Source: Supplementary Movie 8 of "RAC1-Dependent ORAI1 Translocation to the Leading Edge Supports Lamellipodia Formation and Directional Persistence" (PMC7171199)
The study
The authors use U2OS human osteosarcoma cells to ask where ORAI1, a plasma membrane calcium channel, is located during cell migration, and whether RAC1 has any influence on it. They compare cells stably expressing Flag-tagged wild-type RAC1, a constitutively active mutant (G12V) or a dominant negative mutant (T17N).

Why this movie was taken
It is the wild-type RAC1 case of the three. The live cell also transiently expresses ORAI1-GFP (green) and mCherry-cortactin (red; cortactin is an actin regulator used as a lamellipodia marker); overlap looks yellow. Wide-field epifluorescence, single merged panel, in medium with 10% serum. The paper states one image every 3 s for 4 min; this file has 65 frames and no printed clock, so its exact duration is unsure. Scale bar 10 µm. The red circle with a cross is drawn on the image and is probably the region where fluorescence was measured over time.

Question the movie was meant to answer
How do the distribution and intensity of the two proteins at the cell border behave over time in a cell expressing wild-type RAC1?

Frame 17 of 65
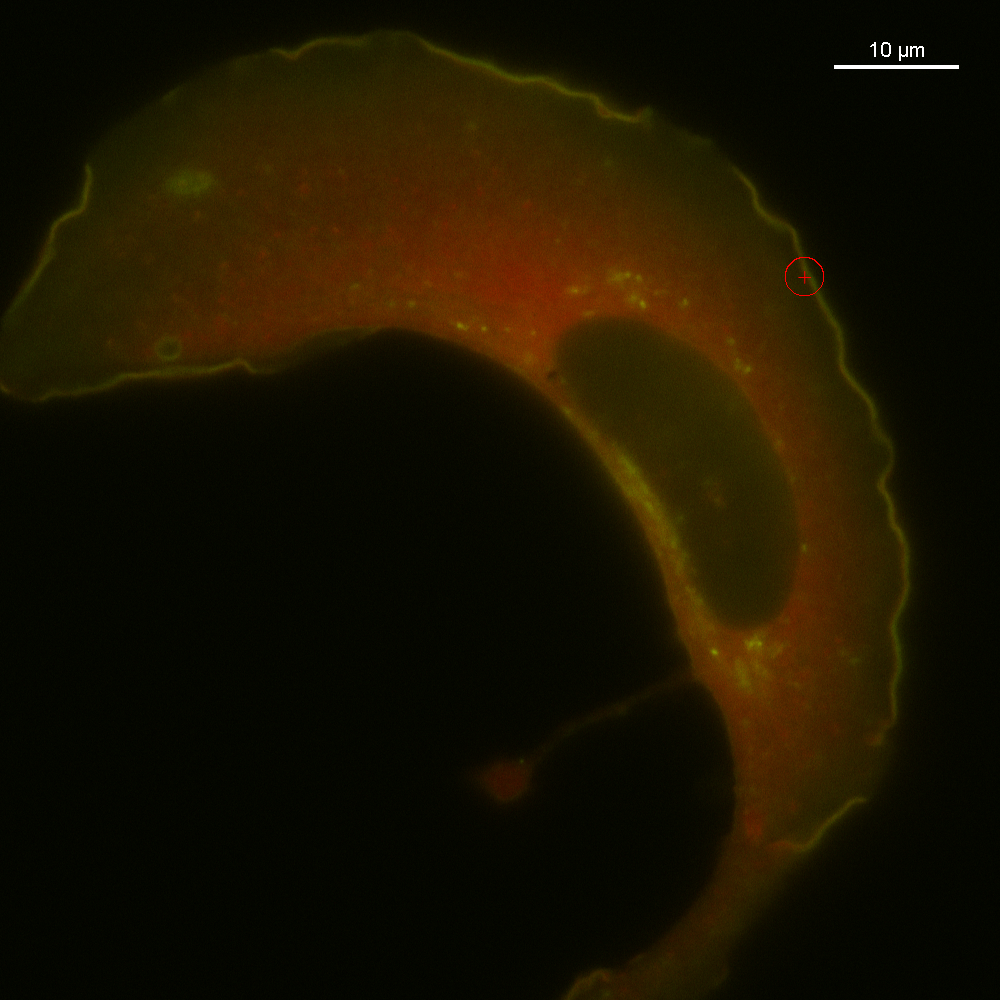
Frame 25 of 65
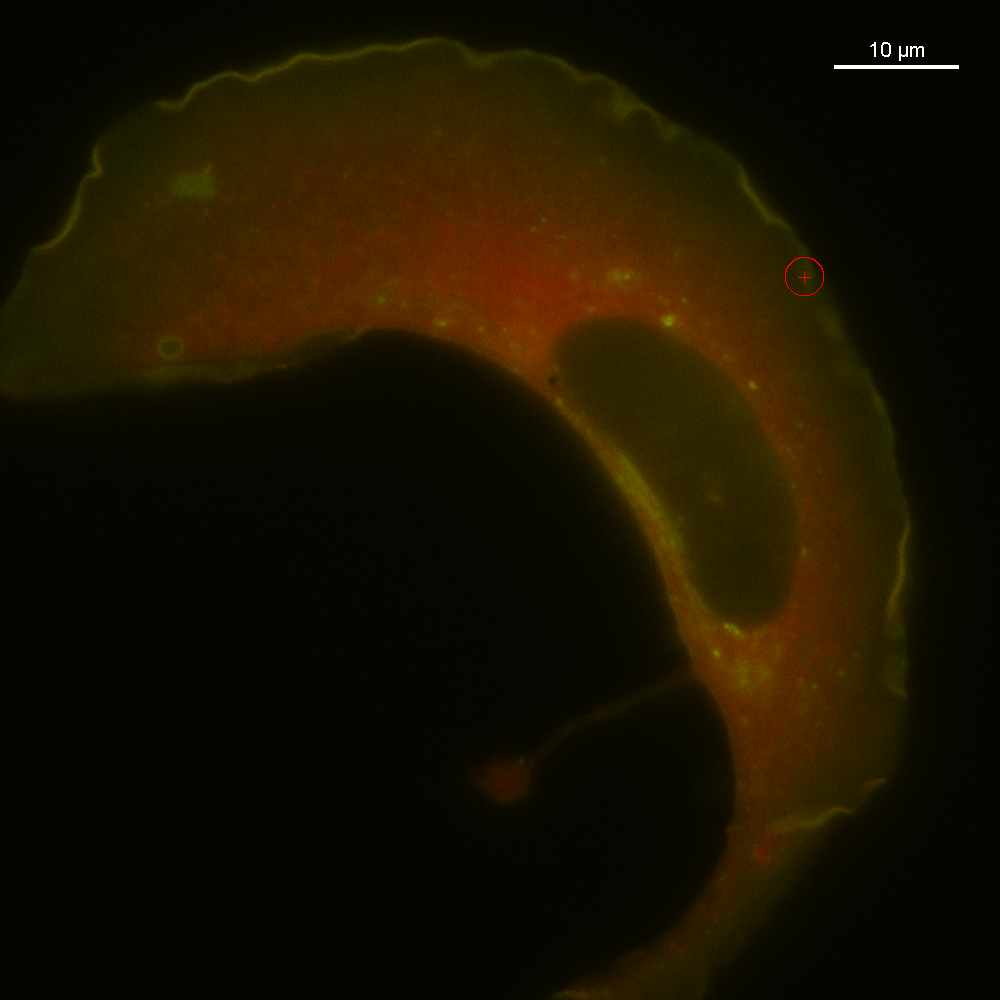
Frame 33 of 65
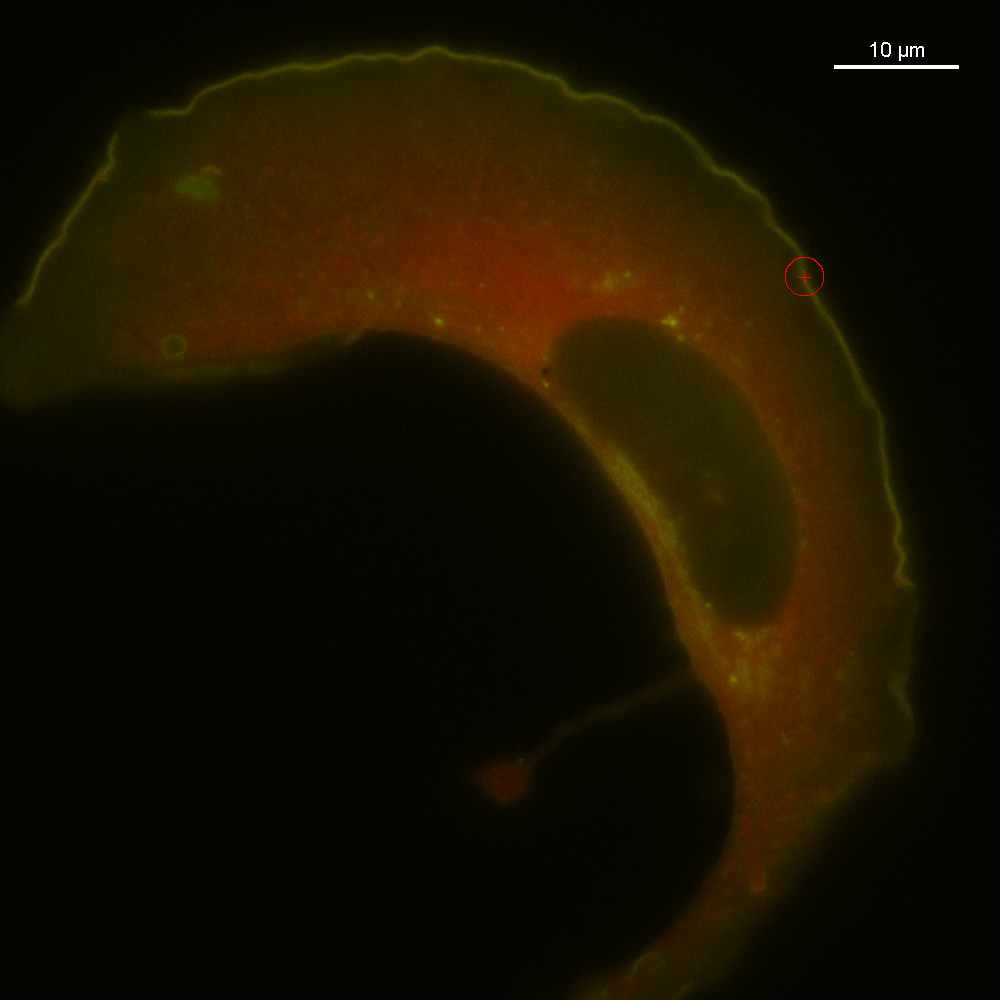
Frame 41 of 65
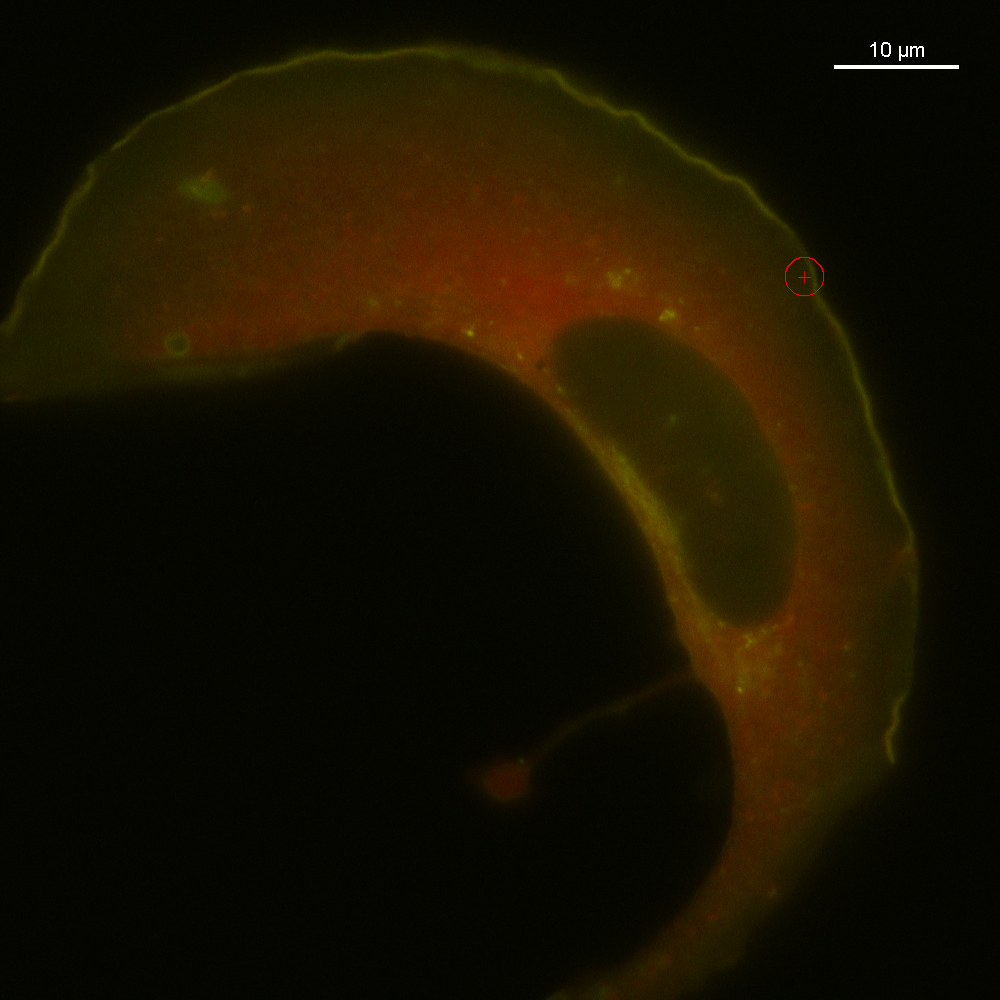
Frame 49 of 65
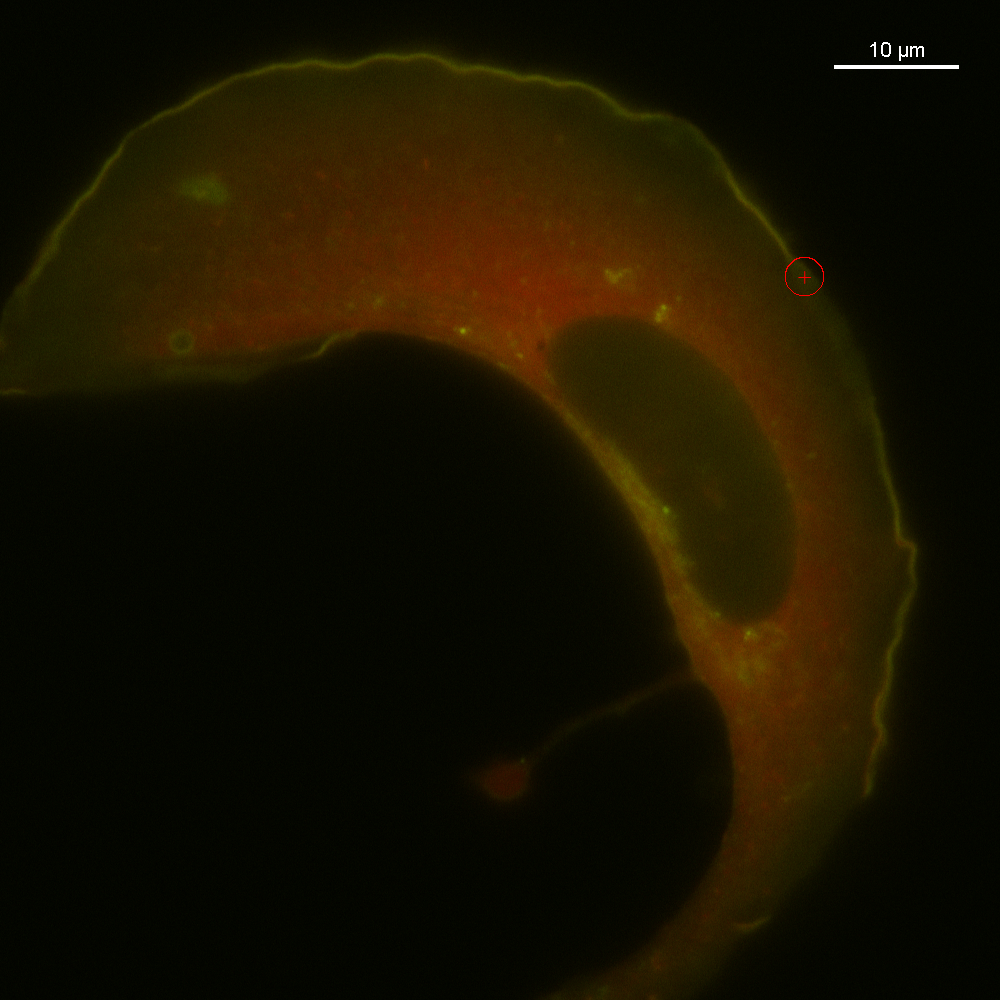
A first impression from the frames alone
The ORAI1 and cortactin line sharpens when an advance turns into withdrawal, so it may mark lifted folds rather than active protrusion. Seen in the frames: advancing stretches usually turn dim and diffuse (24-26, 37, 48-50, 54), and withdrawing stretches regain a sharp line (17, 32, 43, 59-61). The earlier notes put the strongest sharpening 3-6 s after the fastest withdrawal, with a gain in the line far above the change in the strip across the margin. Inference: membrane and actin are folded or compacted locally. This matters because cortactin was used as a lamellipodia marker and a bright border could be read as channel recruitment. Some advancing stretches keep their rim, so the link is a trend.

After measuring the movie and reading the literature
Bright cell rim marks withdrawing, possibly folded, edge
In one wild-type RAC1 cell the bright line of calcium channel and cortactin at the border sharpened in 72 of 76 edge withdrawals and faded in 44 of 44 advances, while the total light across the border usually changed little, so the line looks mainly like the same material packed into a narrow strip; whether that strip is folded upward was not tested.

What could not be tested comes first. These are single-plane epifluorescence files without a membrane dye, so whether the bright line is an upturned fold, a flat thickened rim, or material drawn from the neighbouring sheet cannot be decided. All counts come from one cell per RAC1 form.

A crawling cell pushes out a thin sheet, the lamellipodium. Here its border carries a line where ORAI1 and cortactin both look bright. The reader noticed that the line fades during advance and sharpens during withdrawal.

That holds. In the wild-type RAC1 cell the rim sharpened in 72 of 76 withdrawals and faded in 44 of 44 advances. Prominence is anticorrelated with edge position at 24 of 24 sampled sites, beyond time-shifted controls, and other edge definitions agree. The line is dimmest at the outermost position, recovers within about 9 s and is brightest at the innermost position. It is a trend: 32% of fast-advancing samples keep a strong rim.

Does protein arrive, or is existing material packed? If the edge simply moved, light in a fixed strip should fall by about 25 units per pixel; it fell by about 2. Less than half of the expected light was lost at 20 of 22 sites and in 69 of 76 withdrawals. Net arrival is not needed to explain the flicker.

Several measurements cut the other way. Strip light rose in 31 of 76 withdrawals and two sites kept little. Line signal is greener than the dim sheet, so a modest ORAI1-specific gain, or unequal haze, remains open. In the G12V cell the relation repeats (51 of 52 withdrawals), but conservation is looser and strip green is 7% higher when the rim is bright. The space-rolled control was too broad to help. The T17N cell has no rim and little motion, so it agrees without testing the link.

The paper calls this ruffling and plots joint spikes that follow the local rim. Fig S7 measures cortical enrichment in a band about 0.66 um wide, similar to the edge shift; packing could contribute, which is inference.

Curled margins, bright collapse and unfurling of folds and false enrichment from membrane shape are in print, and the 2017 predecessor shows the same paired spikes. What remains new is the phase and near-conservation for these two proteins in two cells. It does not contradict ORAI1-cortactin binding or differences between RAC1 mutants.

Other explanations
1. Net recruitment to the rim during withdrawal. For: 31 of 76 withdrawals gain strip light; greener line; 7% green gain in G12V. Against: in the wild-type cell strip totals are not higher with a bright rim. Transfer from the neighbouring sheet would mimic conservation. About 15% as main cause.
2. Flat compaction or thickening without lifting. Fits the light measurements as well as a fold. Against: only appearance and precedent. Untested. About 25%, as an alternative geometry.
3. Focus change alone. Against: sharp and blurred stretches coexist in single frames. Local defocus of a lifted sheet belongs to the fold account. No stack to test it. About 5%.
4. Edge-threshold artefact. Against: a brighter rim would push a threshold edge outward, opposite to the result; low-threshold and red-channel edges agree. About 2%.
5. Bleaching or drift. Against: survives trend removal and time shifts. About 1%.

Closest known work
NEAREST, mechanism: PMC4029798 (opened). RAC1-driven lamellipodium extends flat, then curls up its edge as peripheral ruffling; cites Abercrombie 1970. Not ORAI1.
NEAREST, molecules: PMC5428229 (opened; same group, 2017). U2OS ORAI1-GFP and mCherry-CTTN spike identically with preserved ratio, co-localised also 'in the subsequent retractions'; read as a possible physical link. No fold or conservation test in passages read.
PMC8042924 (opened): light-sheet; folds collapse to very bright compact structures and unfurl when RAC1 is reactivated. Different ruffles and marker.
PMC6679585 (opened): membrane shape, including ruffles and folds, mimics enrichment. Worm zygote filopodia.
PMC12752515 (opened): GFP-Rap2a absent from extending and rising on retracting ruffles; read as recruitment.
PMC5730206 (opened): IQGAP1 at retracting edges; weaker match.
PMC11507850 (opened): review, leading edge folding backward.
LEFT AS NEW: only the measured edge phase and near-conservation of strip light for ORAI1/cortactin, in two cells.

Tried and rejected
- Red outer fringe as cortactin leading ORAI1: rejected, fits sequential channels (stated for fixed cells).
- Spikes in the circle as amount of cell inside it: not supported, r = -0.04, but the area measure is near-saturated, so a weak test.
- Green/red ratio as proof of folding or recruitment: inconclusive because of red haze.
- Space-rolled null: broad (-0.68 to 0.06), since neighbouring sites share behaviour and the drawn circle splits the margin. The position of sharpening was therefore not shown to be site-specific by that test; time shifts and per-site signs were used.
- Strip limits varied: median slope/lamella 0.04-0.11 in wild type, 0.16-0.22 in G12V.
- Circle sites excluded from main statistics.

